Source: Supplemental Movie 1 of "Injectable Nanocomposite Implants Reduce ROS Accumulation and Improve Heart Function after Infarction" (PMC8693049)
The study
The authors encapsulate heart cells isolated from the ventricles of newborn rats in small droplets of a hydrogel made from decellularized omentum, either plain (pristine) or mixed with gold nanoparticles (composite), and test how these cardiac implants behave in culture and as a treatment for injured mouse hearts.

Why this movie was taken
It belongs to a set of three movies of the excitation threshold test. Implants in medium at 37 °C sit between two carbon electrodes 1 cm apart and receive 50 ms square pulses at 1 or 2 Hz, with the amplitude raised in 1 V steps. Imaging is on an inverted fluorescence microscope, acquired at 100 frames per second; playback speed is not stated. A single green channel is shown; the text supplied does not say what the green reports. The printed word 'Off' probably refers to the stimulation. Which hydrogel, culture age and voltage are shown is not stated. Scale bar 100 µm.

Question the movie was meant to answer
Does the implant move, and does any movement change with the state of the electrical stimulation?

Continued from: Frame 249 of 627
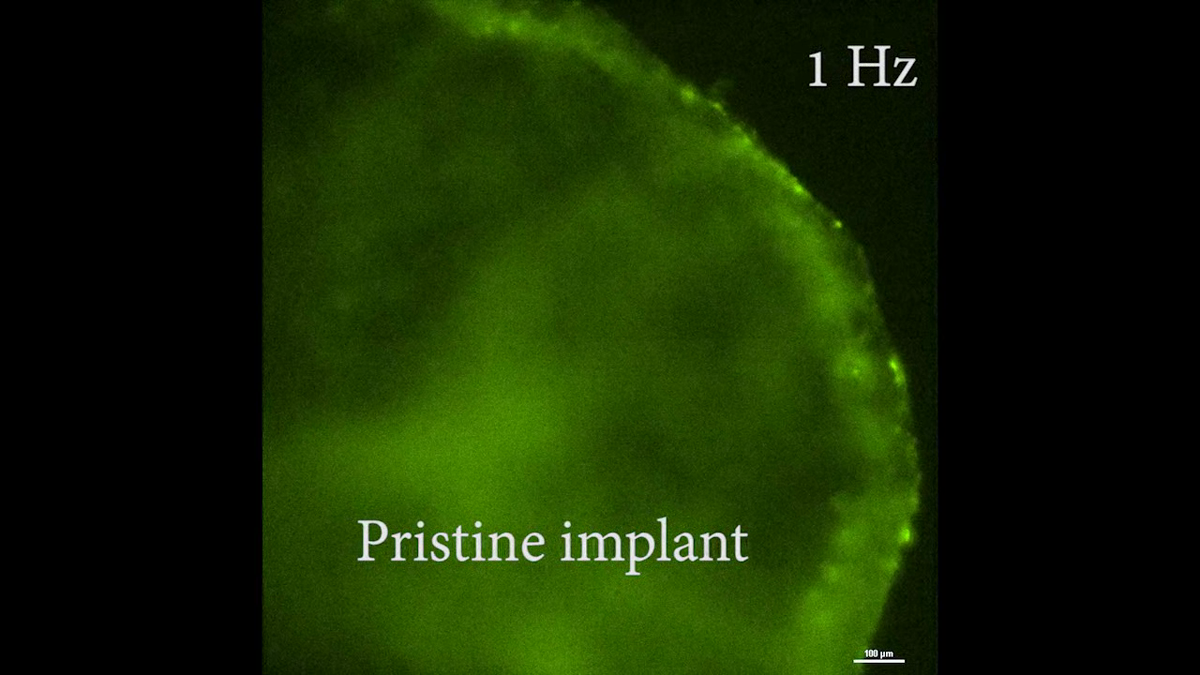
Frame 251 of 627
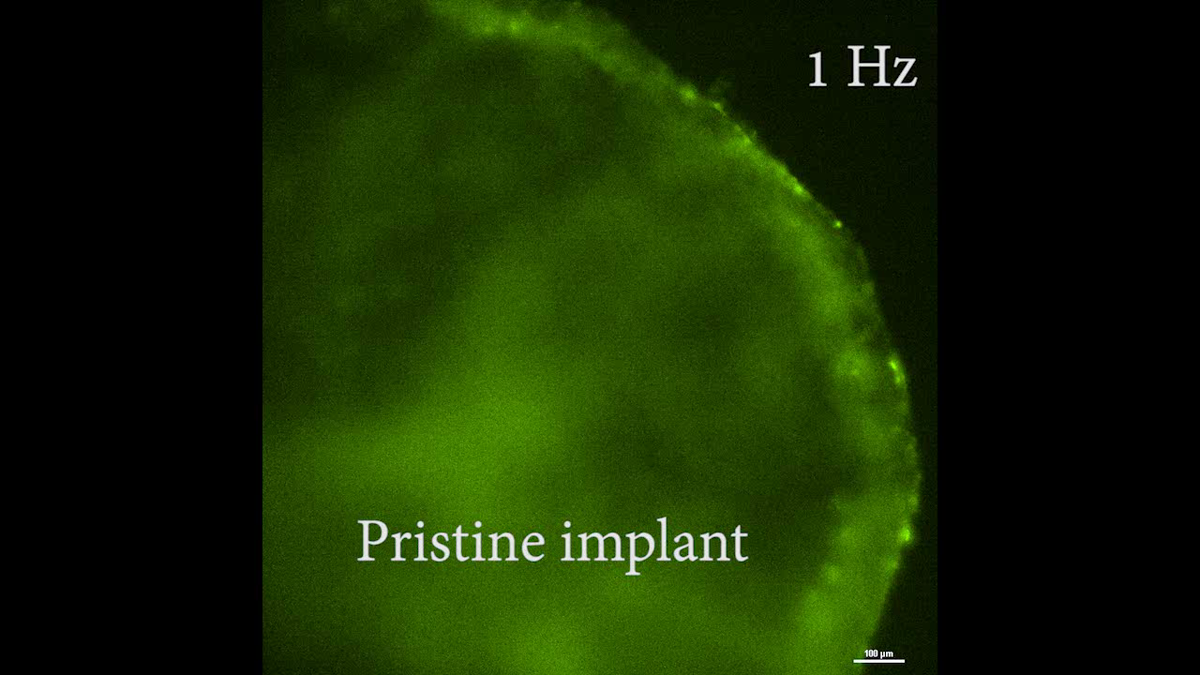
The implant is in the last part of its relaxation. The bright groups fade a little further, the cluster softens, and the margin eases outward by a few tenths of a micrometre as the remaining calcium is cleared and cross-bridges let go. The fading is shared by the groups that took part in the beat, so it is a physiological decay; only the finer change in texture of the blurred interior is compression.

By the rhythm of the previous beats, the leading band beside the cluster should already be brightening again. It is not. Either this pulse has failed to capture or, more likely, the train has ended just before the caption changes, as it seemed to begin just before the caption appeared. About 80 ms is too short to decide between these.

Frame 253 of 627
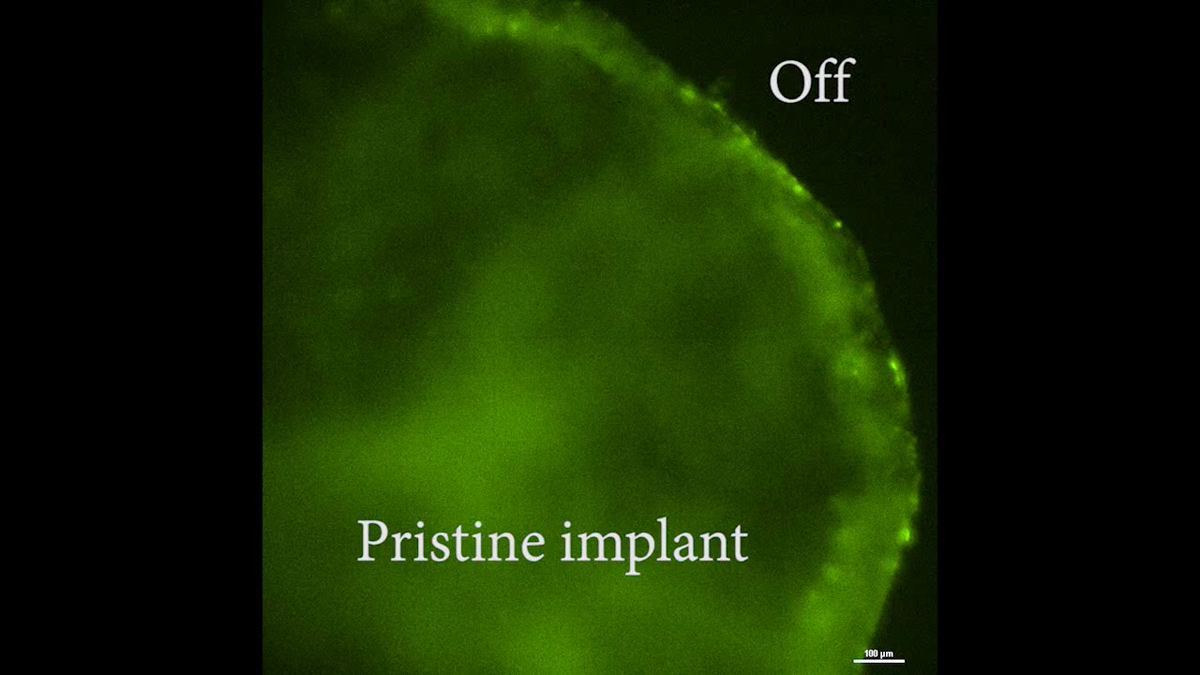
Pacing ends, as the label returns to "Off", and the implant does not begin a sixth beat. The groups that contracted are dimming to near their resting level and the margin holds within a micrometre of its original position. Five seconds of "1 Hz" have given five signal transients and five inward twitches, one for each expected pulse.

Stopping with the pulses is as informative as starting with them: the beats were driven by the field and were not a spontaneous rhythm that happened to run. The tissue therefore lies above its excitation threshold at this voltage, even in plain gel. The path is probably field-induced depolarization, sodium-channel firing, calcium entry through L-type channels and release from the sarcoplasmic reticulum, with gap junctions carrying excitation where cells touch.

The threshold itself cannot be read here, because the voltage is not given and no failing step is shown.

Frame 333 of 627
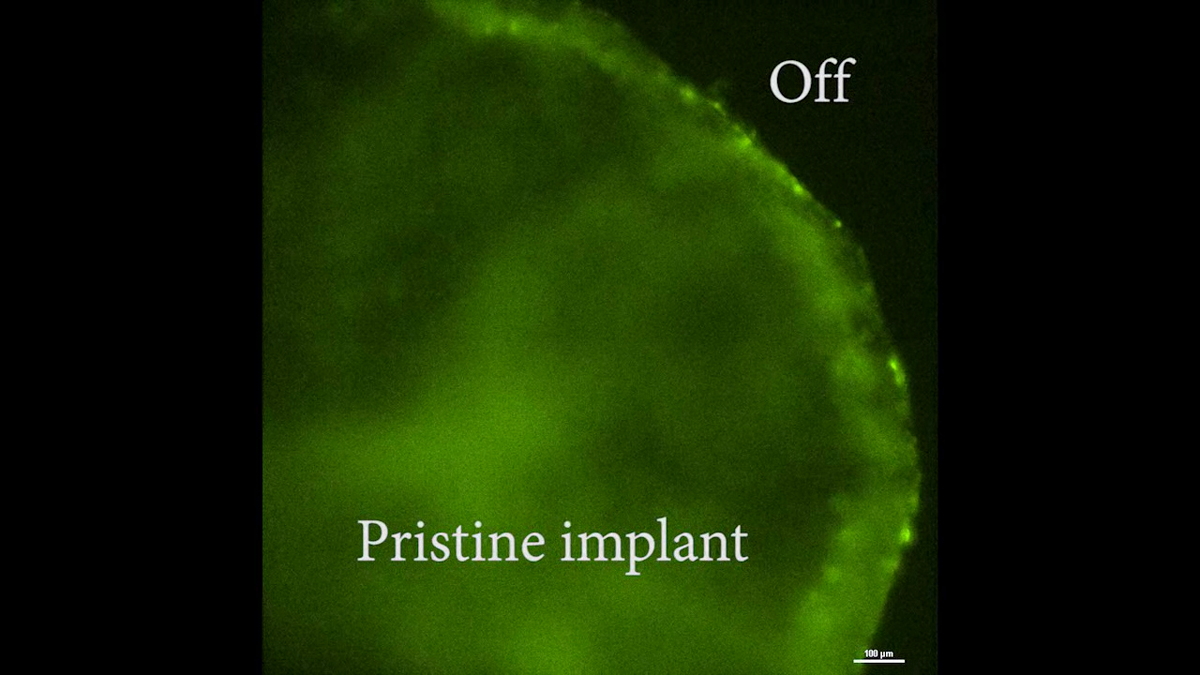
The implant relaxes and stays at rest as a tissue, but a few of its cells fire alone. The cluster needs about a second to lose its last excess signal, slower than its neighbours. Then, about 1.3 s after the label changed, a patch some 40 µm wide within it brightens by about 30%, as strongly as during a paced beat, peaks in about 0.4 s and fades over the next second. Its neighbours do not follow at once and the margin does not move; a spot nearby along the rim rises later, weakly and slowly.

This is probably a spontaneous calcium release or firing of one or a few myocytes. In cardiac muscle generally, pacing loads the sarcoplasmic reticulum, and leak from a full store can start such events. Its failure to spread suggests that these cells are weakly joined to the rest, or that the tissue around them draws off their current.

The isolated rise without movement also confirms that the signal is not just a by-product of contraction. The margin settles a little under 1 µm inside its starting position, from residual tone or slight drift.

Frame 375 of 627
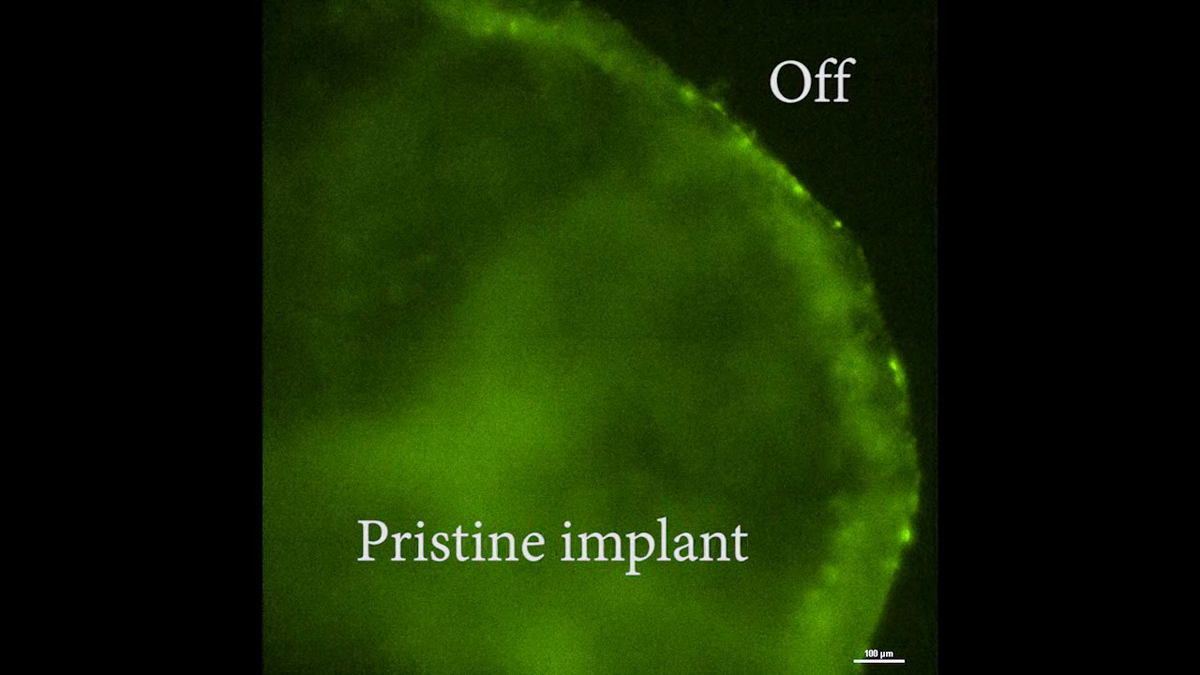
The implant stays at rest for most of this interval, with no coordinated signal or margin movement, and then starts another beat at the very end. At frame 375 the same stretch of rim band that led every earlier beat brightens by about 15%, and the margin has just begun to pull in, by about half a micrometre, although the label still reads "Off". After nearly 5 s of tissue-wide silence, the same site and the same lead over the caption point to the first pulse of a new train more than to a spontaneous beat.

The pause shows that the implant does not keep beating by itself after being paced, so regular tissue-wide pacemaking faster than about 0.2 Hz is unlikely in this state. It was also ample for recovery. In heart cells generally, sodium channels regain availability within tens of milliseconds of repolarization, so a prompt response here is expected.

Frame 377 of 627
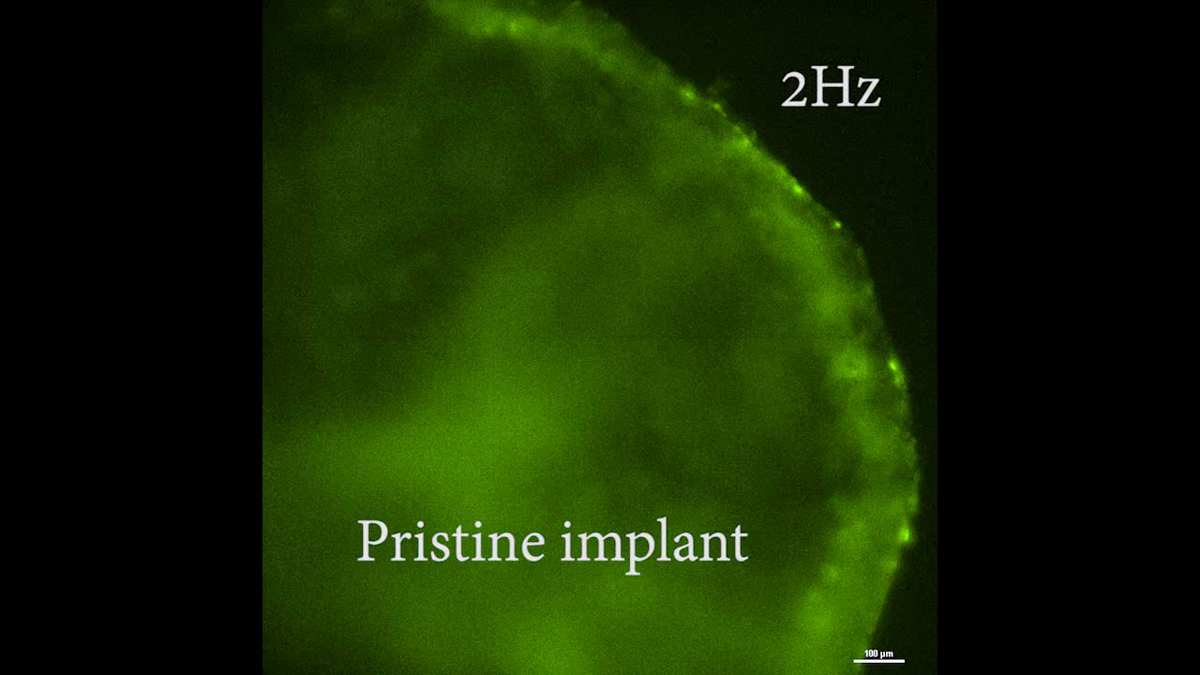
The experiment now switches from rest to the "2 Hz" label, and the implant is already contracting. The cluster brightens by about a fifth, the far rim and deeper groups by more than a tenth, and the margin pulls in by a further 1 µm in about 80 ms. The band beneath the rim looks crisper because its cells are filling with calcium signal, spreading from the stretch that led the beat.

This first beat starts from full rest, so it should be as large as those at 1 Hz. What the faster rate will test is recovery. With about 0.5 s between pulses and a signal that took about 0.3 s to fall halfway, calcium will not be fully cleared before the next release. The sodium channels should have time to recover and follow each pulse, but relaxation may not be complete.

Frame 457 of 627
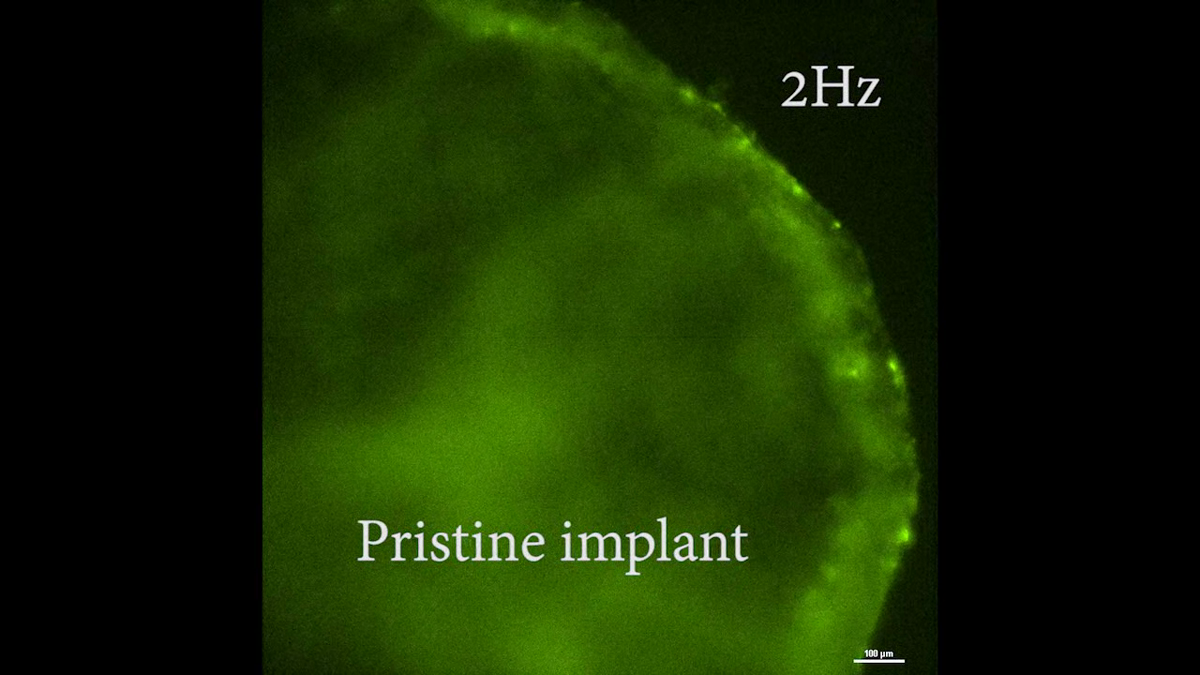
The implant follows the faster pulses one to one. Seven transients pass, about 12.5 movie frames or 0.5 s apart, and the margin pulls in with each. Doubling the rate therefore does not defeat capture: sodium channels recover and the tissue fires every time.

What changes is relaxation. The signal peaks at the same height as at 1 Hz but no longer falls near rest between beats: its low point stays roughly 13% above baseline, compared with 4-5% at 1 Hz, and the rise per beat drops by about 40%. The twitches shrink in step, from about 2.2 to 1.3 µm, because the margin is held inward. Higher diastolic calcium at faster rates is known from rat ventricular myocytes, where entry per unit time grows and clearance has less time [PMC5556151]. The gel itself may add slow elastic recoil.

The rim farthest from the leading band now lags it by about 0.1 s, slightly more than at 1 Hz, which fits slower conduction or release in incompletely recovered cells.

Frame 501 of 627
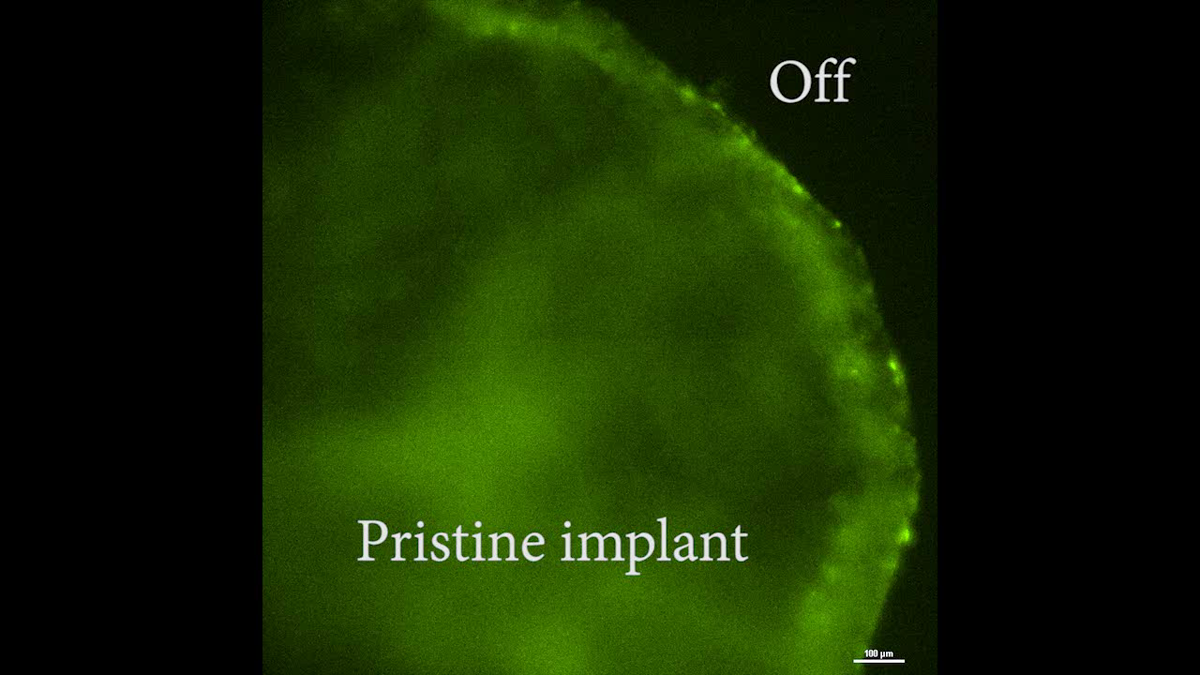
The implant makes three more beats and then starts to relax as the label returns to "Off", so the "2 Hz" period has given ten transients and ten twitches in about 5 s. The last beats are as large as the earlier ones, so neither calcium release nor force fades over the train. At the switch the cluster softens along with the rest of the band because its calcium signal is falling, and the margin eases outward by about 1.5 µm from its last peak.

Capture holds at both rates, and beats again stop with the pulses. The tissue's refractory period must be shorter than 0.5 s at this voltage, as expected for rat ventricular cells with their brief action potentials. What limits this plain implant at 2 Hz is relaxation between beats, probably calcium uptake that is slow in immature myocytes together with the sluggish recoil of the gel.

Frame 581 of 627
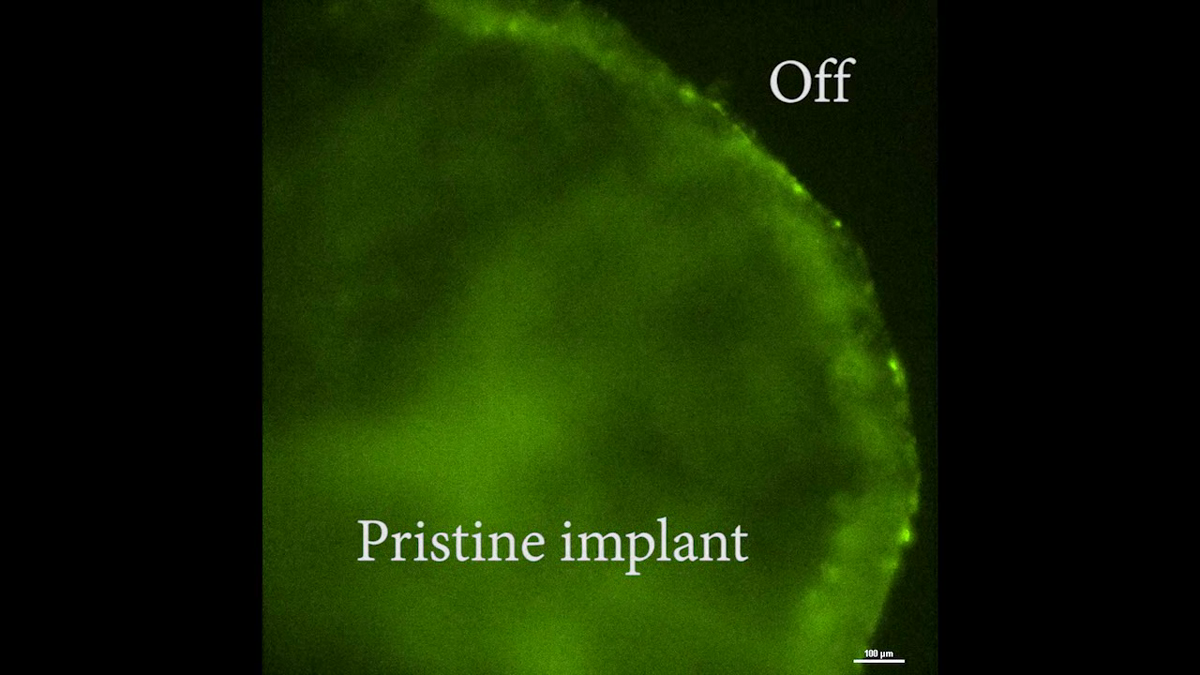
The implant relaxes after the 2 Hz train and then stays at rest. The bright groups fall back to near their resting signal within about a second, the cluster among the slowest, as calcium accumulated during fast pacing is cleared. The margin recoils as well, but settles about 1 µm or slightly more inside its original position. That may be residual tension in the cells, slow elastic recovery of the gel, or a slight drift of the droplet; the movie cannot separate these.

No further tissue-wide beat follows in about 3 s. In heart tissue generally, rapid pacing can briefly silence pacemaker cells, because the sodium entering with each action potential drives the Na⁺/K⁺ pump to hyperpolarize them. That is not needed here, since the tissue was also quiet before any pulses. The quiet again shows that the movement depended on the pulses.

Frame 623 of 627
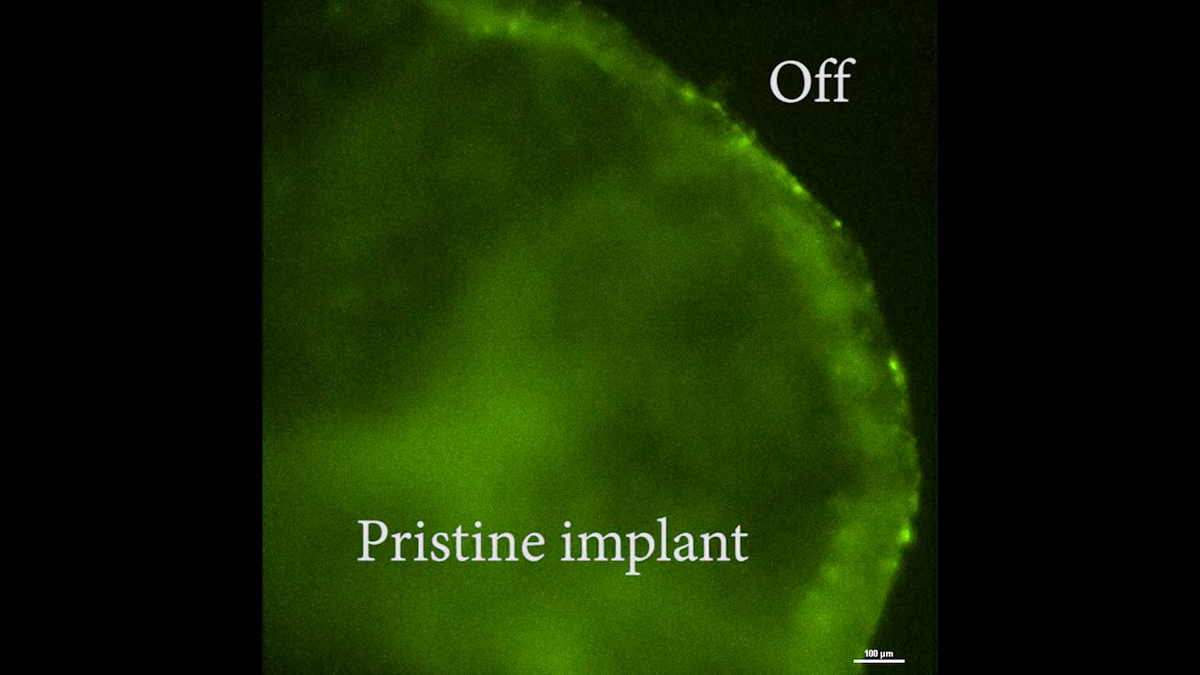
The implant stays at rest to the end of the labelled record: the rim cells keep their spacing, the margin neither shortens nor recoils, and no coordinated signal spreads through the tissue. The cluster stays at its resting brightness.

For the question asked, this plain-gel implant moves when it is stimulated and only then: five small twitches at 1 Hz, ten at 2 Hz, and no tissue-wide beat in the unstimulated periods. Each twitch comes with a rise in the cells' signal that precedes it, so the field evidently triggers firing, calcium release and then contraction. The response is modest, about 1-2 µm at the margin of a droplet over a millimetre across, which fits myocytes concentrated near the surface pulling on a soft gel.

The absence of spontaneous tissue-wide beating is secure for these few-second periods, not for slower rhythms. The threshold remains unknown without the voltage.

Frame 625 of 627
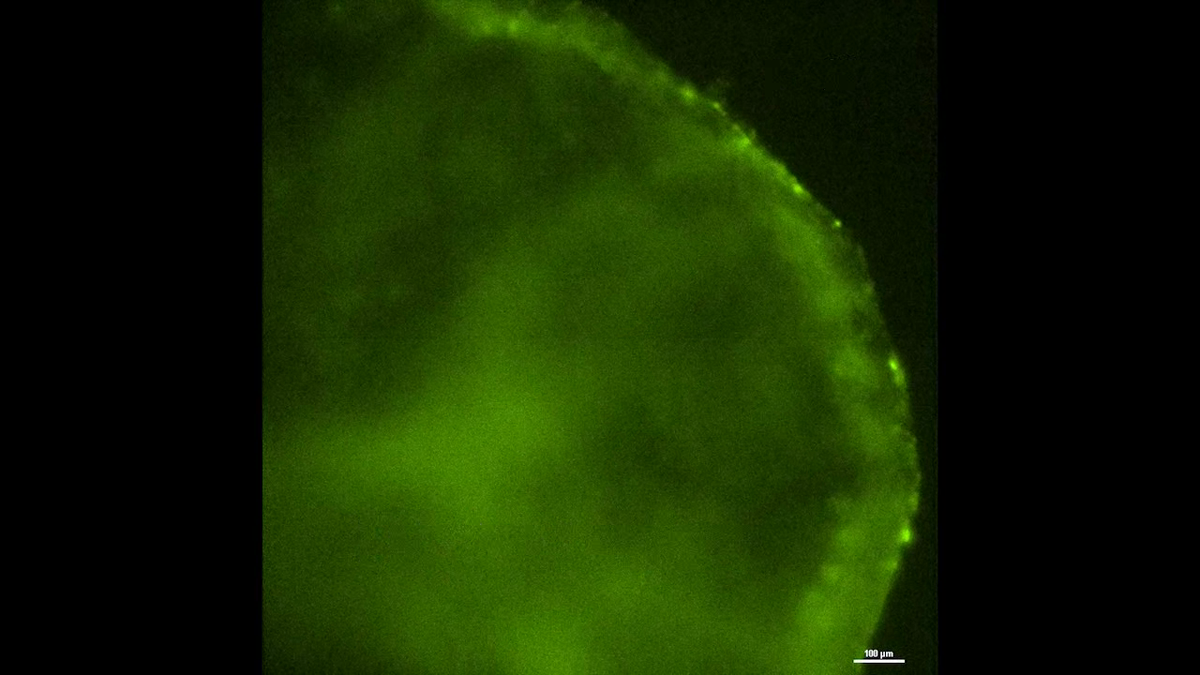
The implant stays at rest as both captions disappear: the cells strung along the rim keep their spacing, and the margin neither shortens nor recoils. The interior uncovered by the lost caption shows only the same diffuse, out-of-focus signal, with no coordinated rise that could suggest excitation spreading through deeper cells.

The missing label does not tell us that stimulation changed. It ends after about 124 frames, close to the length of the earlier periods, so the captions were probably timed in editing. They are nevertheless a good guide: both trains of beats started only about a tenth of a second before their caption appeared and ended with it.

The biological reading is unchanged. Without pulses, the myocytes rest together, with calcium low and no group driving the others.

